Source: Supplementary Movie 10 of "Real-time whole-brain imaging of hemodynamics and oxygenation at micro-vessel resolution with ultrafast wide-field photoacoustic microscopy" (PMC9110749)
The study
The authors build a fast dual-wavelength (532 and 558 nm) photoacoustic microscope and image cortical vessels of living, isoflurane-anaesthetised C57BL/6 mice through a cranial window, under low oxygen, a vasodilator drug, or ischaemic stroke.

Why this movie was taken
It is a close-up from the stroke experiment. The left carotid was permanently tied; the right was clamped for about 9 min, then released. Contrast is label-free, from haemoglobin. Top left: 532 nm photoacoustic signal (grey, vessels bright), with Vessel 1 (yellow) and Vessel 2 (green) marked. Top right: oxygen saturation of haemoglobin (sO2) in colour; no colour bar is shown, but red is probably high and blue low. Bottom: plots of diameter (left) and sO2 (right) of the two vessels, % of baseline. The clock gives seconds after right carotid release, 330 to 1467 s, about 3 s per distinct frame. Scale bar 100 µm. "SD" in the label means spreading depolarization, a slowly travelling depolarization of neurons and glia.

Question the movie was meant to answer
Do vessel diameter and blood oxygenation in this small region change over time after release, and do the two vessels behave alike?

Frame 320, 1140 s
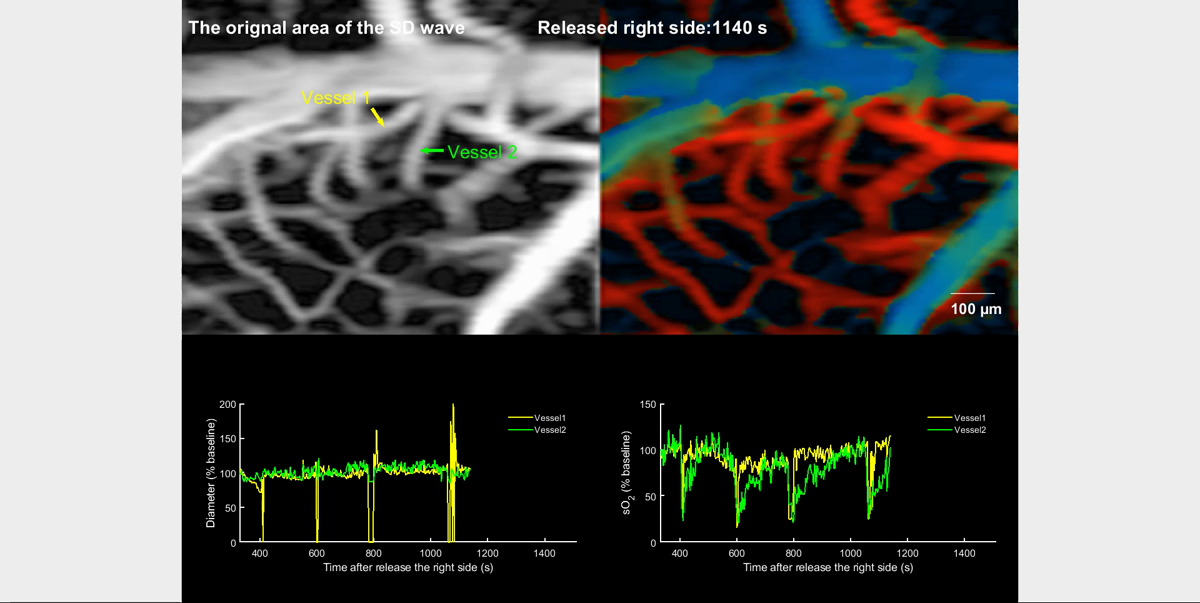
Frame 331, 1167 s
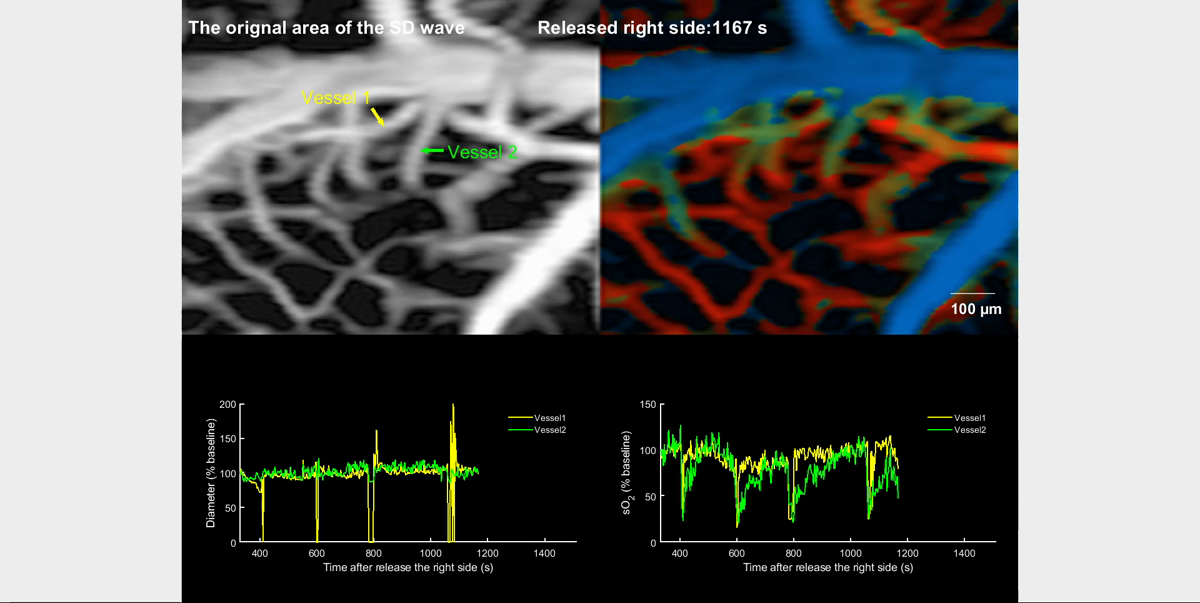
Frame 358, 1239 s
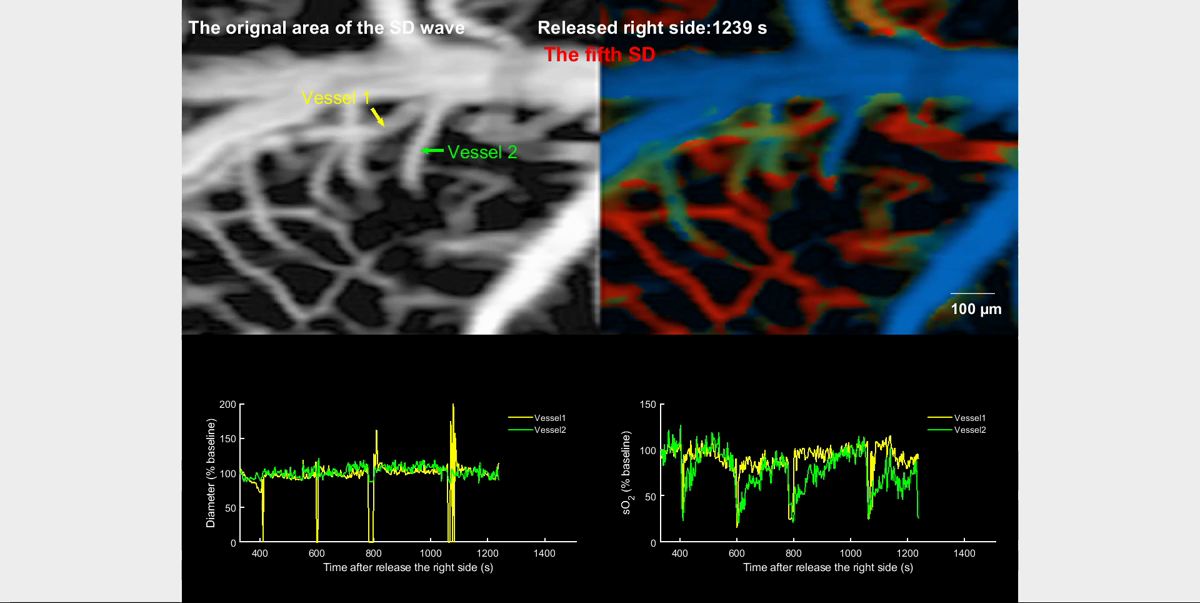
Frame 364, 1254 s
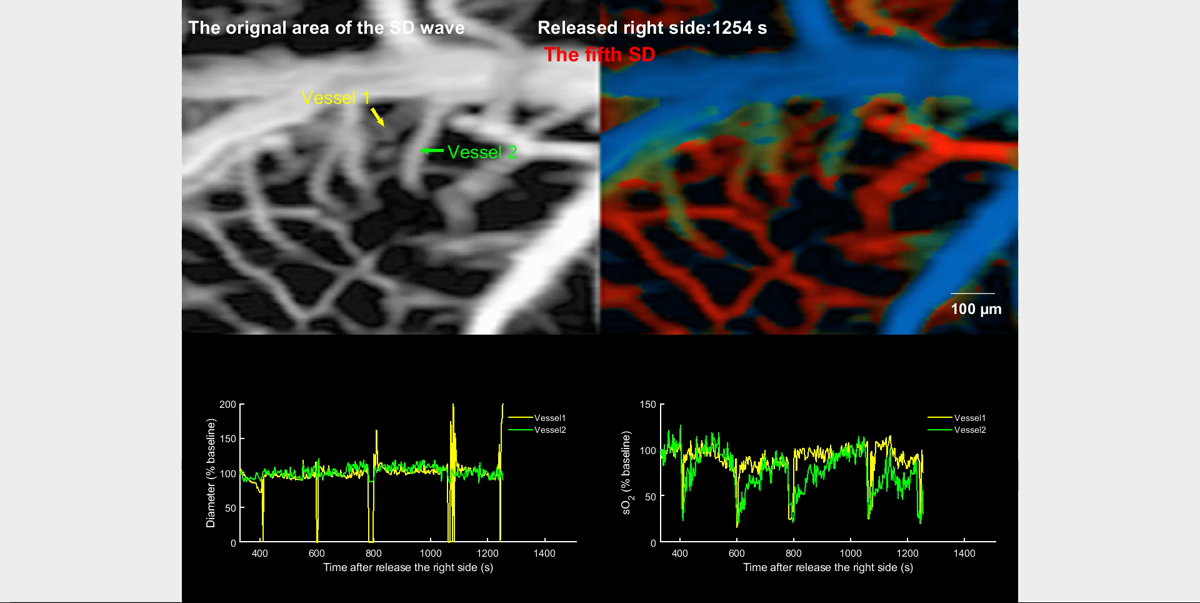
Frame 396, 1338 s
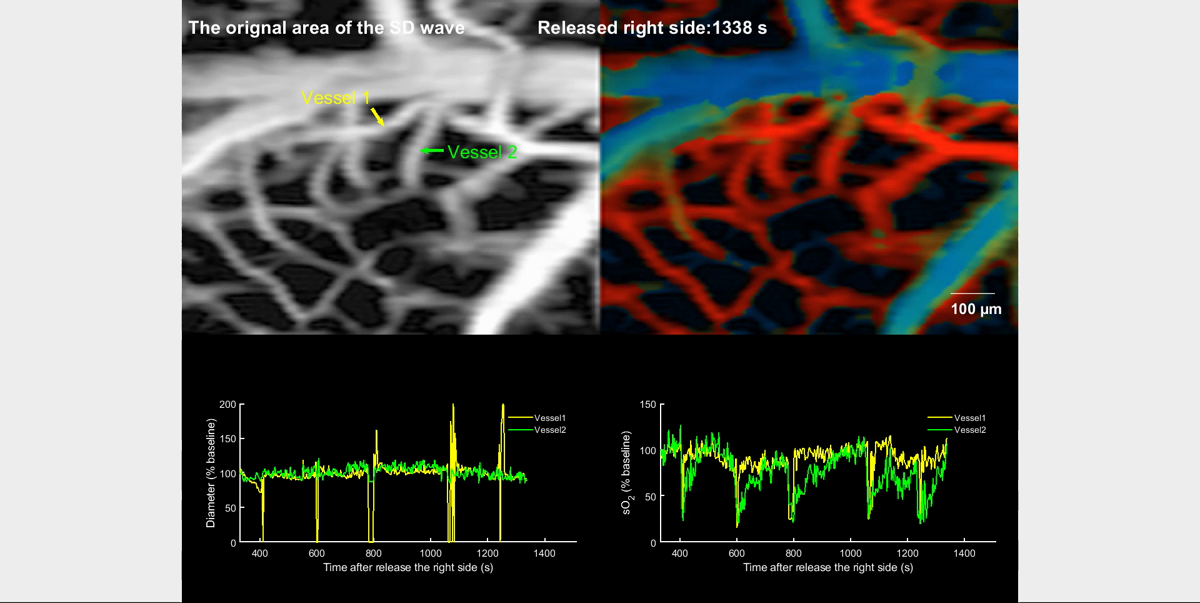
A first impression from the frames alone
The fifth constriction sweep runs in the opposite direction through a region labelled as the origin of the wave. Seen: in the first four episodes Vessel 1, the mesh or the link fade first and the crossing vessel beyond the upper trunk last. In the fifth, the part beyond the trunk dims at about 1230-1233 s, the stout branch and mesh at 1236-1239 s, and Vessel 1 at 1245-1248 s. Inference: the fifth depolarization probably entered from outside, from a second focus or as a wave returning around injured tissue. It came about 183 s after the fourth closure of Vessel 1. Depolarization itself is not visible, and a different order of vessel failure could also reverse the sequence.

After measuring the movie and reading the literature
Fifth stroke wave did not start at "origin"
In one mouse after a stroke, four waves of vessel closure were first seen in one small patch of cortex, but the fifth was seen earlier at sites about a millimetre behind and half to one millimetre in front of it before it reached that patch, although the paper labels the patch as the starting point of all five.

First, the limits. This is one animal; the whole-cortex check is the same recording in a wider view, sampled every 9 s; depolarization was never measured; and no test available here identifies the source of the fifth wave.

The movie shows a patch of mouse cortex, under a millimetre wide, that the authors label as where all five spreading-depolarization waves began. The first reader saw vessels vanish in a different order in the fifth episode. That holds. After removing duplicated frames, three of three upper-right vessels (crossing, junction, stout branch) lose signal after Vessel 1 in four of four earlier episodes, by 0.6 to 6.8 s, and before it in the fifth, by 6.4 to 7.4 s (by eye). Other vessels discriminate less: the link often leads Vessel 1 anyway, and many early lags are under one frame. Onset maps of the fifth episode are uncorrelated or inverse to the other four, so the order is different rather than mirrored; a crude plane fit even gives episode 1 the same direction as episode 5.

The decisive test was the whole-cortex movie. Of 12 sites, the labelled patch falls first in four of four earlier waves. In the fifth, four sites fall before it: two about 1.2 mm behind, two in front. Those four followed Vessel 1 by 14 to 37 s in every earlier wave and lead it by 12 to 21 s in the fifth, with falls over ten times the quiet noise (blobs; maps). The sites were picked from the fifth wave, and other sites fall in the same sample as the patch. The oxygenation panel shows the same by eye, but shares a wavelength.

So one of five waves reached the labelled origin from outside: well supported. Why is untested. Two new foci, or one wave hidden in lateral, deep or vessel-silent tissue, both fit. No front was detected joining wave 4 to wave 5, against simple re-entry, but a faint unmeasured spot at the lateral edge about 1205 s leaves a lateral path open. That the fifth wave spared cortex taken earlier holds at one far-posterior site only; two other sites barely changed in wave 1 either.

The paper says it localized the origin of 'each' wave and cites this movie, while Fig. 5 maps one representative wave (supplement text). The supplementary figure images could not be viewed. It does not report the exception. The nearest paper opened, PMC7393358, already states that peri-infarct waves in rodents circle the core and that evoked waves change direction. What remains new is a single case, resolved vessel by vessel, of closure converging on a former origin.

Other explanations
(1) Wave still began in the box, with a different order of vessel failure: against, 4 of 4 chosen outside sites that follow the box in all 4 earlier waves precede it by 9-18 s in wave 5; for, vessel signal is only a proxy and vessel sensitivity may have changed. About 4%. (2) Re-entry of wave 4, one form of the hidden-wave reading: for, two fronts closing on the old centre, and circling waves are known in rodents; against, 0 blobs were detected from about 1159 to 1214 s, with the last wave 4 blobs at 1132-1150 s; the faint lateral spot near 1205 s leaves it open. About 30%. (3) Artefact (drift, splices, clock): duplicated frames were removed and two renderings agree, but they come from one recording; the flat vein trace is near saturation and so a weak test; a 36 s clock shift was used to align the movies and cannot change order within a movie. About 2%. (4) Arterial spasm without a wave: cannot be excluded without electrodes; the 9-18 s progression over about a millimetre favours a wave. About 6%. Figures overlap, since (2) is a subset of the main claim.

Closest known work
Nearest opened: PMC7393358 (passages). It states that peri-infarct depolarizations in rodents circle the ischaemic core (citing Kumagai), that radial, spiral and reverberating waves occur in gyrencephalic brain (citing Santos 2014), and that its own KCl-evoked waves in mice changed direction, with no re-entry seen. Same: successive waves take different routes. Left as new: in this one recording, vessel-level closure arriving from both sides on the patch where the previous four waves began. PMC9266990 (passages): mouse artery occlusion, depolarizations complex and variable between animals; no origin shift in the passages read. Search results only, not opened: PMC6572820 (photoacoustic imaging of SD), PMC8504421 (SDs from the site of obstruction). Kumagai and Santos were not read. Nine searches gave no report of this event; that is limited to the open collection.

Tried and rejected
Plane-fit directions: poor (r 0.26-0.57) and, taken at face value, episode 1 points the same way as episode 5, so they do not support a unique reversal. 'Wave 5 spared the frontal and far-posterior cortex': narrowed, because the frontal site (180,50) falls 4% in both wave 1 and wave 5, and (185,275) falls 1% in both; only (135,262) falls more in 4 of 4 earlier waves (7, 27, 68, 75%) than in wave 5 (2%). Refractory tissue stopping wave 5: gaps since wave 4 are about equal, so not claimed. A visible front linking waves 4 and 5: none detected. Speed of wave 5: sampling too coarse.

